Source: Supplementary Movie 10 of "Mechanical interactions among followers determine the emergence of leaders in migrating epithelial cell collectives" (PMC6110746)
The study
The authors release confined monolayers of MDCK II (dog kidney epithelial) cells so that they migrate into free space, and ask how leader cells, edge cells with a large lamellipodium, arise at the margin.

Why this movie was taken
It is the cell-pulling experiment. LifeAct-labelled MDCK cells (green, reports actin) migrated on a fibronectin-coated elastic PDMS membrane until a row of cells had crossed a fine scratched trench at various places. The membrane was stretched in one direction (25% per second), a treatment meant to make cells on one side of the trench pull on those on the other, held for 2 min, relaxed and then moved to the microscope. In the frames the left panel is green fluorescence and the right is phase contrast of the same field (the caption gives the reverse order). The trench is labelled; free space is at the top. The yellow arrow is not explained. The printed clock runs from 00:00 to 03:00, apparently hours:minutes. No scale bar is visible in the frames supplied.

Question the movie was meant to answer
How do the shape and actin of cells at the free edge behave over time after this pull?

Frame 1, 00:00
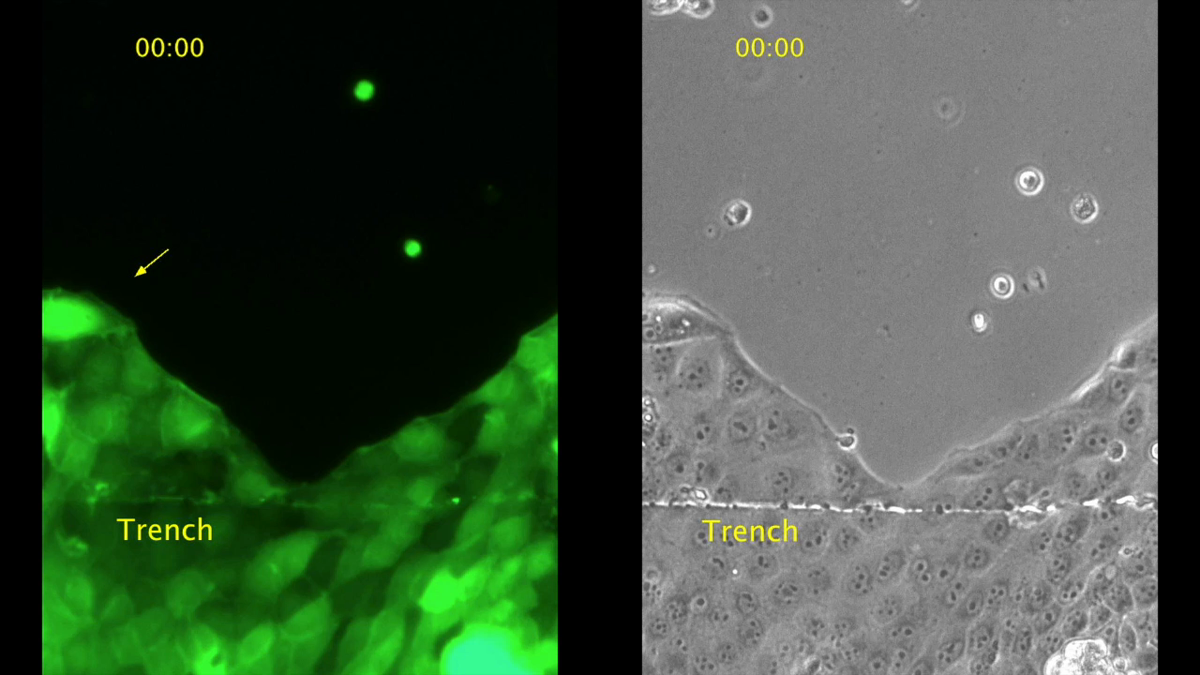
This is an MDCK epithelial sheet, whose cells adhere to fibronectin through integrins and to each other through cadherin junctions coupled to actin, so a force on one cell can reach its neighbours. At a free margin, actin can polymerise into a broad lamellipodium that pulls a cell forward, or be bundled with myosin into a contractile cable that holds the edge smooth. In other work on MDCK sheets, leader cells do the first, while cells flanking them often carry the second. The experiment asks whether a brief pull from cells across the trench shifts edge cells between these behaviours.

At the start of imaging, after stretch and relaxation, the sheet is continuous on both sides of the trench, and its margin forms a deep notch whose base lies just beyond it. Most edge cells look quiet: the flanks are smooth, and LifeAct marks a thin rim along part of the left flank, probably a marginal actin bundle. Near the arrow, a strongly labelled edge cell has a narrow, dim, thin border, perhaps a small lamella, but no broad lamellipodium is evident. Its bright body may reflect LifeAct expression or cell thickness rather than more F-actin. With no pre-stretch frame, none of this can yet be attributed to the pull.

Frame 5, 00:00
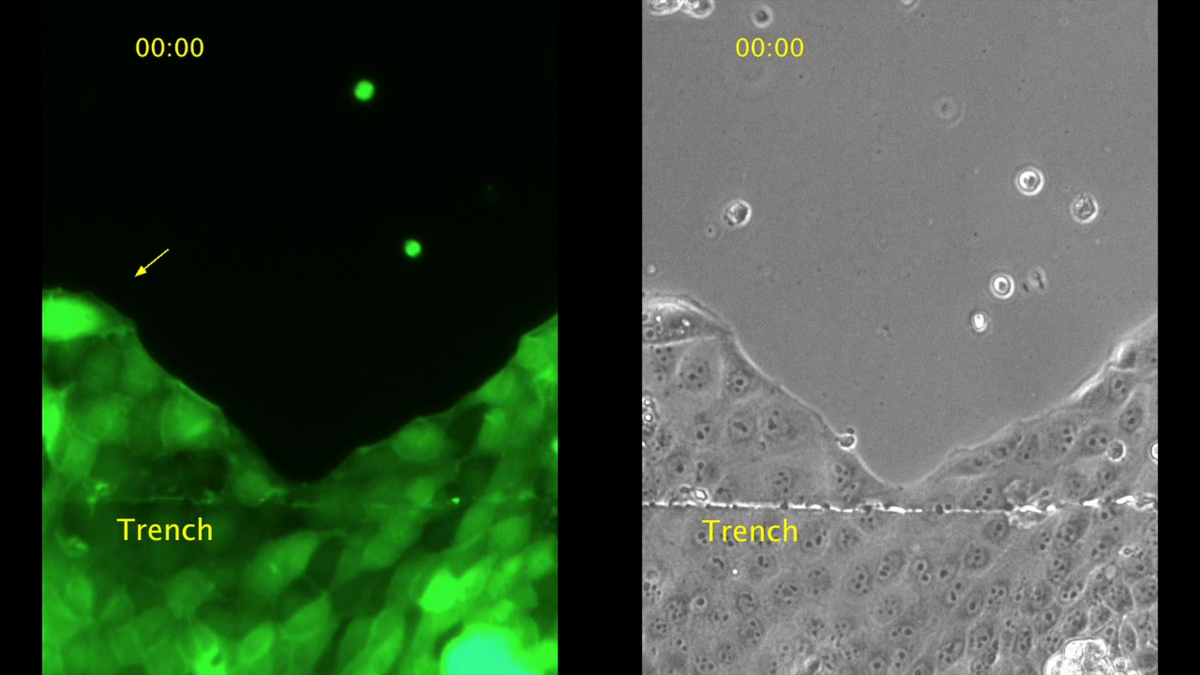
The sheet shows no change, and none should be read into this interval: the clock still stands at 00:00, and even the loose rounded cells in free space keep exactly the same positions, so this is probably the opening image held on screen to show the arrow. The quiet margin therefore says nothing yet about whether the edge cells respond to the pull or ignore it. Lamellipodial actin typically turns over within a minute or so in other migrating cells, so a live margin would be expected to flicker at least slightly over real time. The baseline stays as described: smooth flanks, a thin LifeAct rim along part of the left one, and only a narrow, thin border on the cell near the arrow. If the pull shifts that cell toward leader behaviour, the border should broaden into free space in later frames.

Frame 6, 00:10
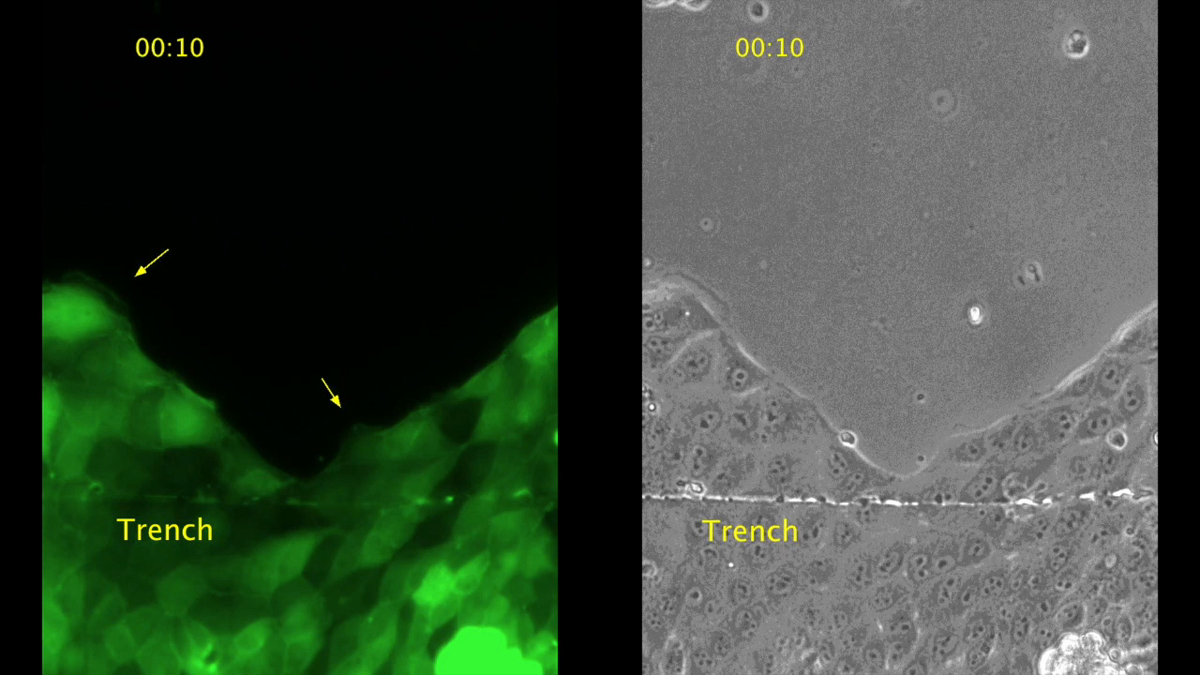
Edge cells at two places on the margin have begun pushing thin lamellae into free space within ten minutes. The strongly labelled cell at the first arrow has widened its thin border into an uneven, weakly LifeAct-positive fringe, the broadening the last note said to look for. At the new arrow, on the right flank near the notch base, a once smooth edge now bulges forward as a faint protrusion. Both advances exceed the slight shift of the trench, so they are not just drift.

Most of the margin between and beyond them stays smooth, so protrusion is local. The speed fits branched actin assembly from existing proteins rather than new gene expression. In other MDCK work, junctional tension can displace merlin and free Rac1 to drive lamellipodia; a pull from cells across the trench could act this way, but spontaneous protrusion remains possible without an unpulled control. LifeAct is dimmer across the sheet, probably from imaging, so the fainter left-flank rim does not show cable loss.

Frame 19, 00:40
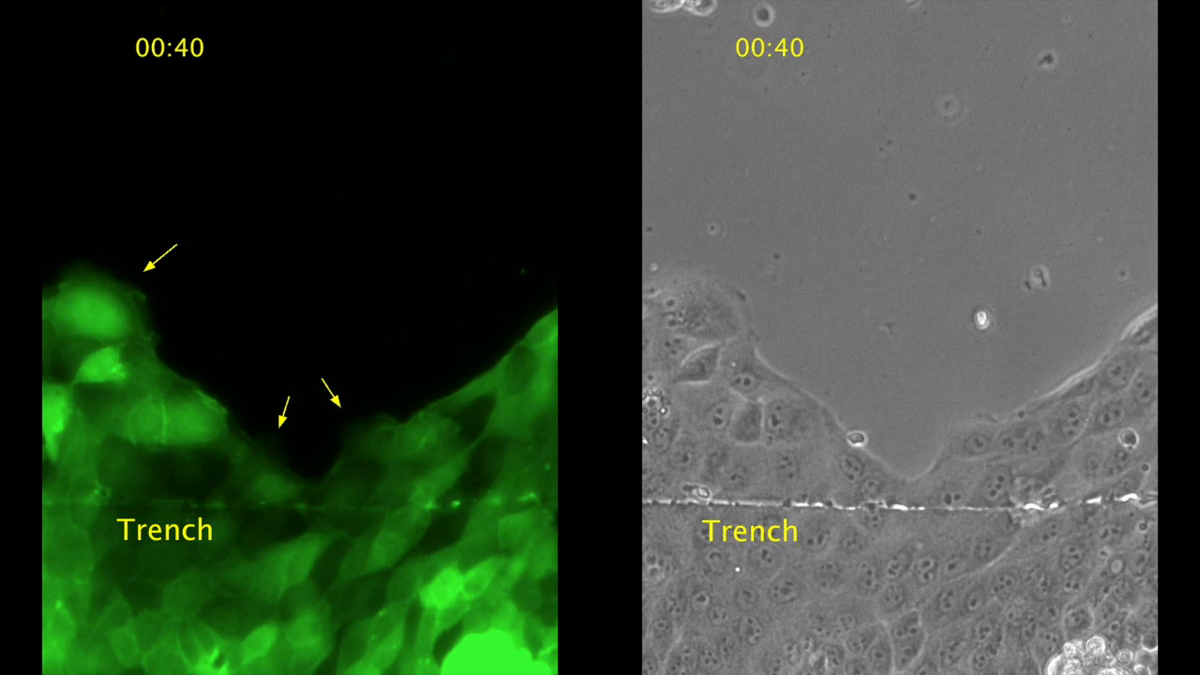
Protrusion is spreading from local lamellae into broader leading edges, and a third edge cell appears to join. The cell at the first arrow has flattened and fanned out: its bright phase rim gives way to a wide, thin lamella, with LifeAct in folds along its front at 00:20 that suggest ruffling. The bulge on the right flank broadens more slowly. At 00:40 a faint LifeAct apron extends from the left flank near the notch base, under the new arrow. Such staggered onsets suggest that each cell probably crosses its own threshold for Rac-driven actin assembly, perhaps after different loads.

The bodies of the protruding cells already follow. Relative to the trench, the paired nuclei of the first cell move outward and toward the notch by a little less than one nuclear width in this half hour, and the nucleus behind the right-flank bulge moves about half a width. The lamellae are therefore probably gripping fibronectin and bearing traction, not just spreading over it. The notch base itself has hardly moved and the outer right flank stays smooth.

Between 00:30 and 00:40, two cells behind the left margin become darker, sharply bordered and brighter in LifeAct, and their nucleoli fade in phase. They are probably rounding for mitosis, though contraction alone could look similar. LifeAct has brightened across the sheet, supporting an imaging cause for the earlier dimming.

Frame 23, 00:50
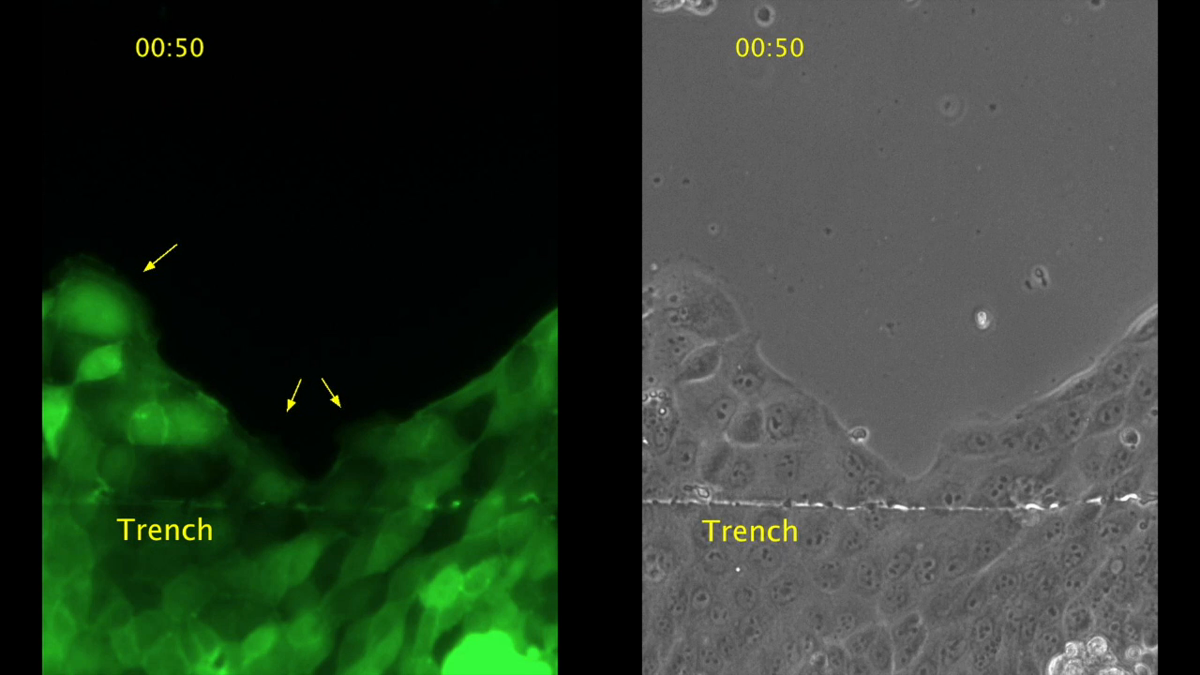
The edge cell at the first arrow is still building its lamella. Its thin apron reaches slightly farther into free space, and a faint, broken LifeAct line now runs along its front, well ahead of the cell body. This fits continued actin assembly at the membrane, with fresh adhesions to fibronectin probably holding the gain; the paired nuclei edge forward too.

Just behind it, the margin forms a sharper corner where this cell meets its neighbour, and the flank below remains smooth. The spreading cell is probably drawing on their junction while the flank stays under tension, although the neighbour could be extending a small process of its own. Near the notch base, the lamellae persist with little clear advance. The left one is so faint in LifeAct that its arrow's outward shift is only weak evidence of growth.

The two compact cells behind the margin have become more oval and bright-bordered in phase, with no clear nucleoli, and one shows LifeAct around its outline. This favours mitotic rounding, with actin gathering in a stiff cortex, over simple contraction. LifeAct dims sheet-wide again, probably from imaging rather than actin loss.

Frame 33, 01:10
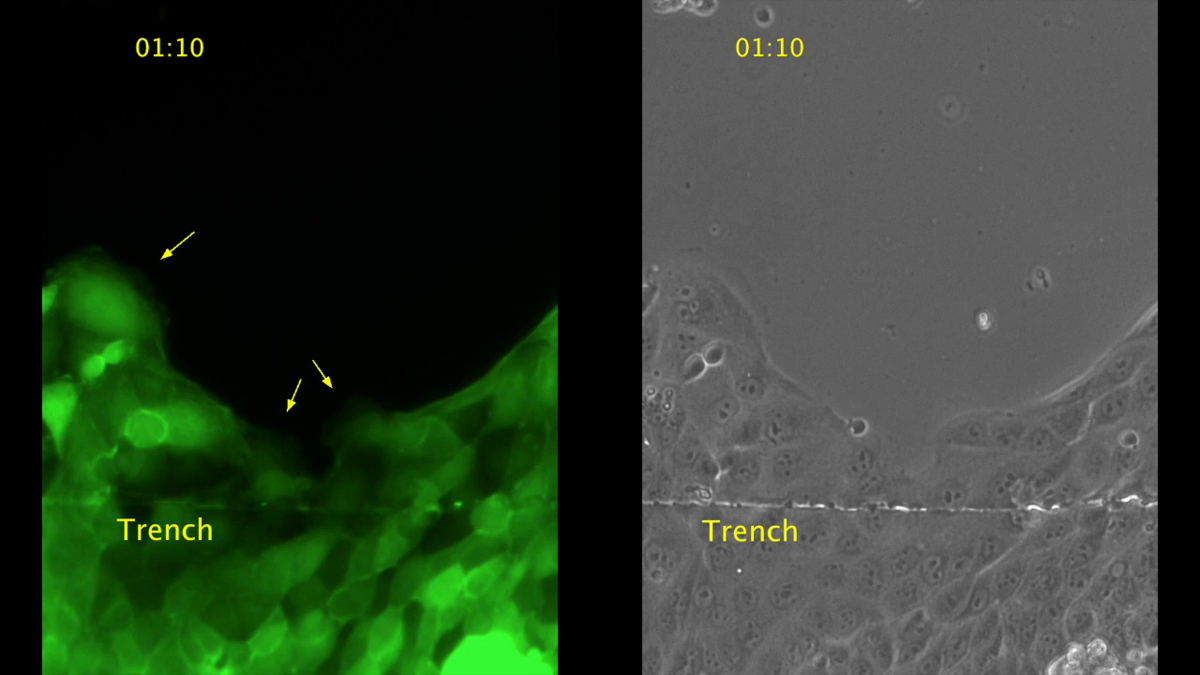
The edge cells keep extending lamellae while a cell just behind the margin divides. The lamella at the first arrow broadens outward and down its flank, its nuclei advance by about half a nuclear width, and by 01:00 the sharp corner with its neighbour has smoothed out, so local strain there was short-lived. Near the notch base, both lamellae reach farther into the gap, and the sharp phase edge at the base fades, consistent with thin lamellae spreading over it. Continued growth more than an hour into imaging suggests sustained protrusive signalling, probably through Rac and Arp2/3.

Between 01:00 and 01:10, the compact cell below the first protruding cell becomes two rounded, LifeAct-bright bodies and so has divided. The second compact cell is now round, with no visible nucleoli and a bright LifeAct ring, as expected of a mitotic cortex. A third rounded cell, nearer the trench, gains a bright cleft and may be dividing too.

Along the outer right flank, LifeAct now traces a smooth rim, probably a marginal bundle, though sharper focus could contribute. Protrusion thus remains confined to particular cells.

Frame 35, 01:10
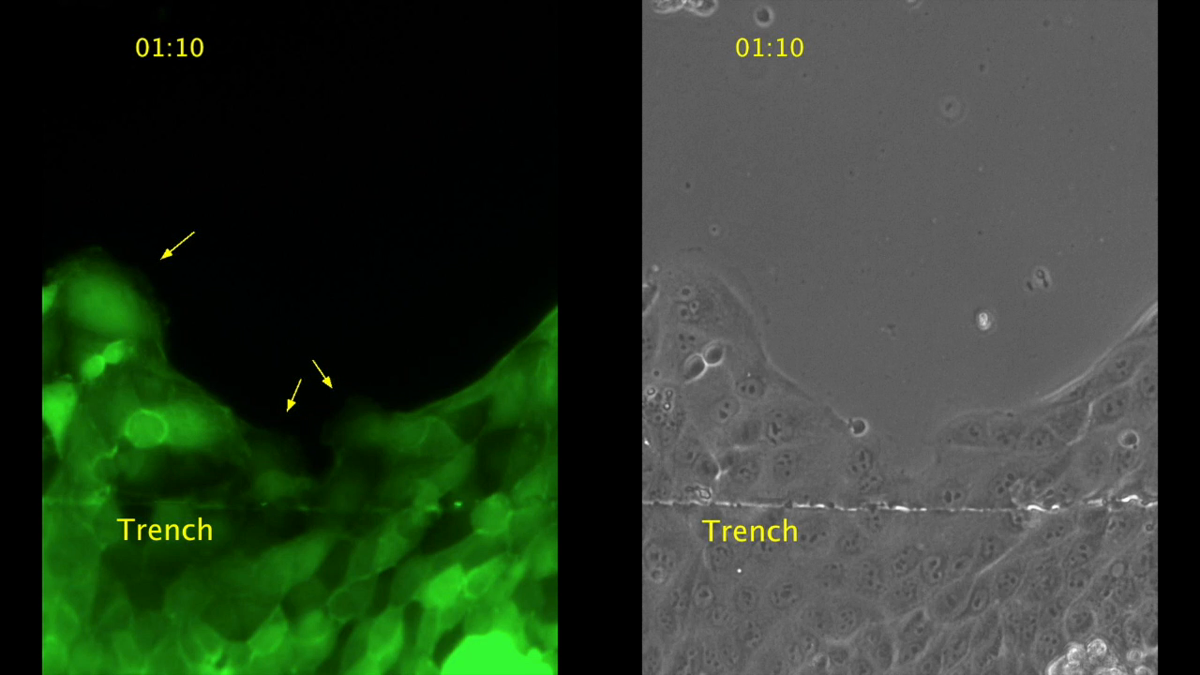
The sheet shows no change here: the clock still reads 01:10, and the edge cells, the dividing pair and even the loose bodies in free space hold identical positions, so this is the same image held on screen. It therefore gives no evidence that the lamellae have paused or stabilised, or about how fast the daughter cells separate.

The state to carry forward is a margin of mixed behaviours. The cell at the first arrow and the cells on both sides of the notch base have thin, weakly LifeAct-positive lamellae, while the outer right flank keeps its smooth LifeAct rim. The two daughters behind the first cell are still rounded and pressed together, as expected soon after cleavage. The first cell's paired nuclei have already moved more than one nuclear width outward and toward the notch since imaging began. If it is becoming a leader, that movement should continue behind its lamella; a front that folds back while the body stalls would point to transient ruffling instead.

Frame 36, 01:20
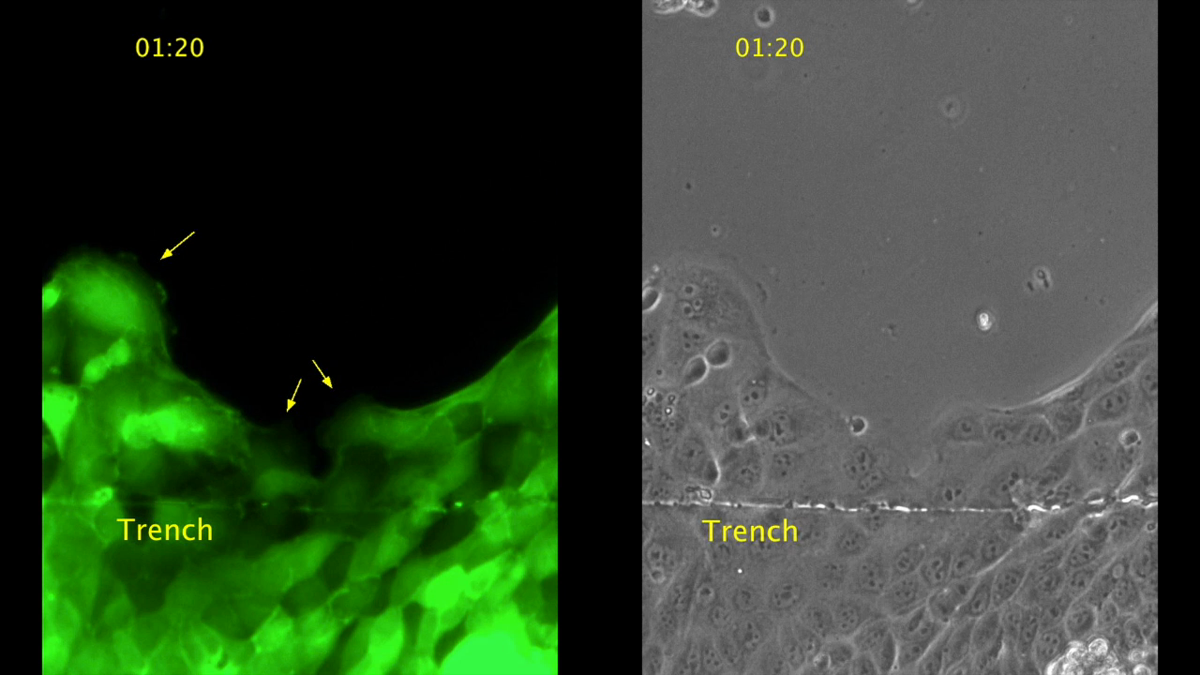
The edge cells are holding their lamellae rather than advancing them much. At the first arrow the front gains only a little, on the side facing the notch, but short, patchy LifeAct accumulations now stand out along it. These are probably small ruffles, where actin keeps assembling but the membrane lifts or folds back instead of gaining ground, although actin at adhesions could look similar. The nuclei, which had been following steadily, slow almost to a stop, so body and front pause together. Near the notch base the lamellae persist with no clear gain, and the outer right flank stays smooth.

Behind the margin, the two daughters look less evenly round in LifeAct, perhaps starting to relax their mitotic cortex, though phase still shows them compact. The nearby rounded cell has lost its LifeAct ring and split: phase shows two compact bodies with a bright cleft between them, and LifeAct shows a lobed mass that overlaps a bright neighbour. It has therefore divided, about ten minutes after the first. LifeAct is brighter sheet-wide, probably from imaging, which may exaggerate the patches.

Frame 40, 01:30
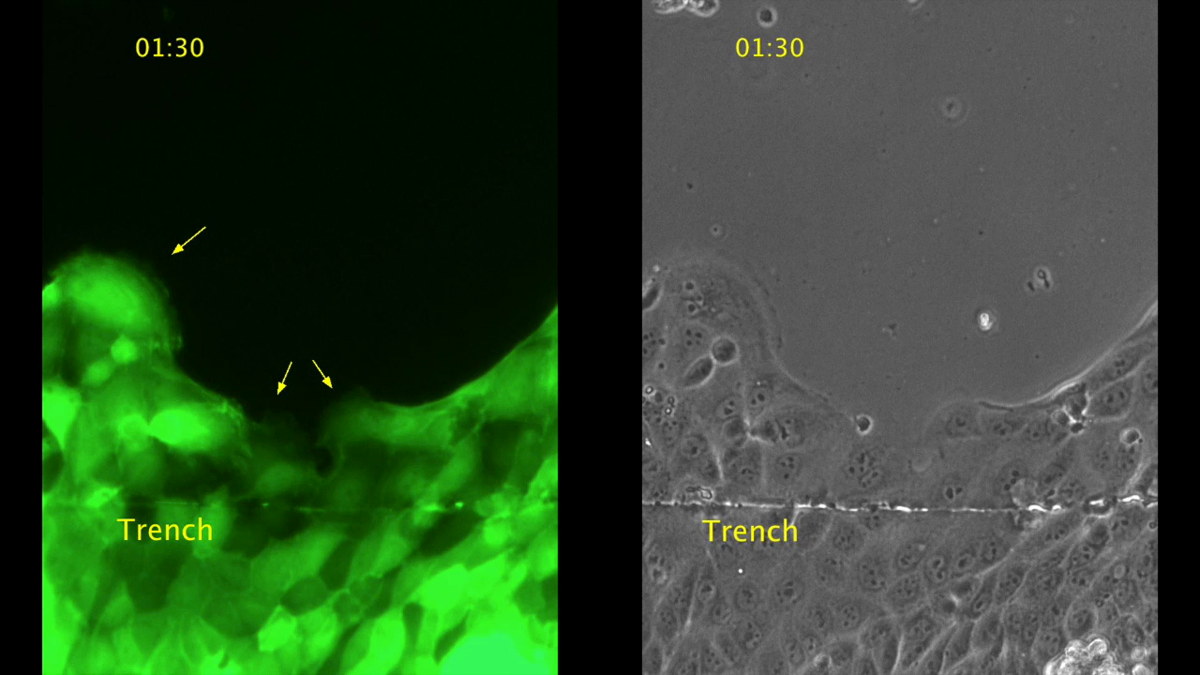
The edge cells have resumed advancing after the stall at 01:20. The cell at the first arrow pushes its lamella outward along the flank facing the notch, and phase contrast shows a wider thin apron there. Short LifeAct streaks reach its edge, probably small actin bundles or folds left by ruffling. Its nuclei move only slightly in this interval, but they already lie about two nuclear widths from their starting place, so protrusion leads and the body follows in slower steps. Where this cell meets its neighbour, the margin is stepped again, showing that protrusion outpaces the flank below.

Near the notch base, both faint lamellae reach farther out, leaving a narrowing cleft between them, though sheet-wide brightening exaggerates their visible extent. The left flank beside them gains LifeAct patches, perhaps ruffles.

The two first daughters now differ: one stays round while the other elongates and dims in LifeAct, probably relaxing its mitotic cortex first. Just behind the outer right margin, a weakly labelled cell whose borders had brightened at 01:20 becomes a cluster of small, refractile lobes. It may be dividing with a blebbing cortex, since anaphase cells often bleb at their poles (PMC8065111), although fragmentation in death is possible. The margin beside it stays smooth.

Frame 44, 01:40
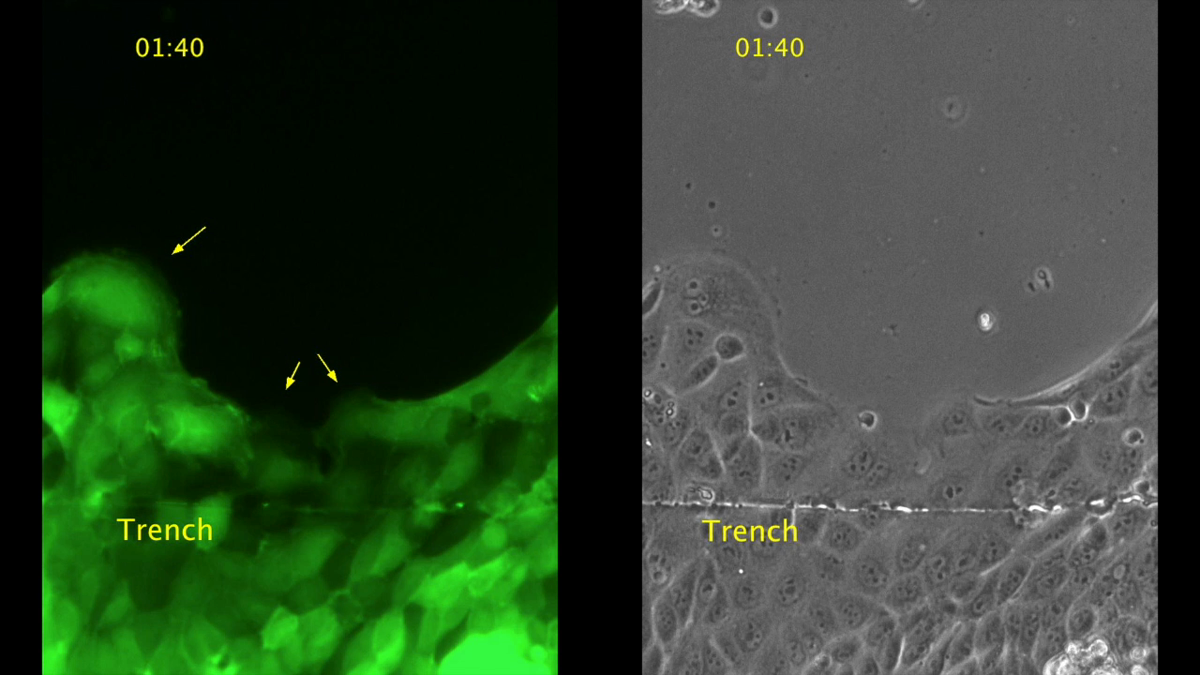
The edge cells are consolidating, with only modest gains. The lamella at the first arrow keeps nearly the same reach and its LifeAct streaks persist, while its nuclei creep forward, so the cell remains protrusive during a slow phase of movement. The step below it is shallower, probably because the neighbour is spreading or being drawn outward, and small LifeAct patches on that left flank suggest local ruffling. Near the notch base, both lamellae gain slightly relative to the trench and narrow the cleft between them.

Behind the margin, one daughter of the first division stays compact and round while its sister flattens further. The daughters of the second division also spread and look less bright, while the junction between them stands out in phase, perhaps as the cells pull or thicken along it. LifeAct dims across the sheet, so intensity alone shows no actin loss.

Behind the outer right margin, the refractile cluster resolves into two small rounded bodies, and two weakly labelled patches lie there in LifeAct. This favours division over death, the earlier lobes being blebs of a cell in cytokinesis. The margin beside them stays smooth and continuous.

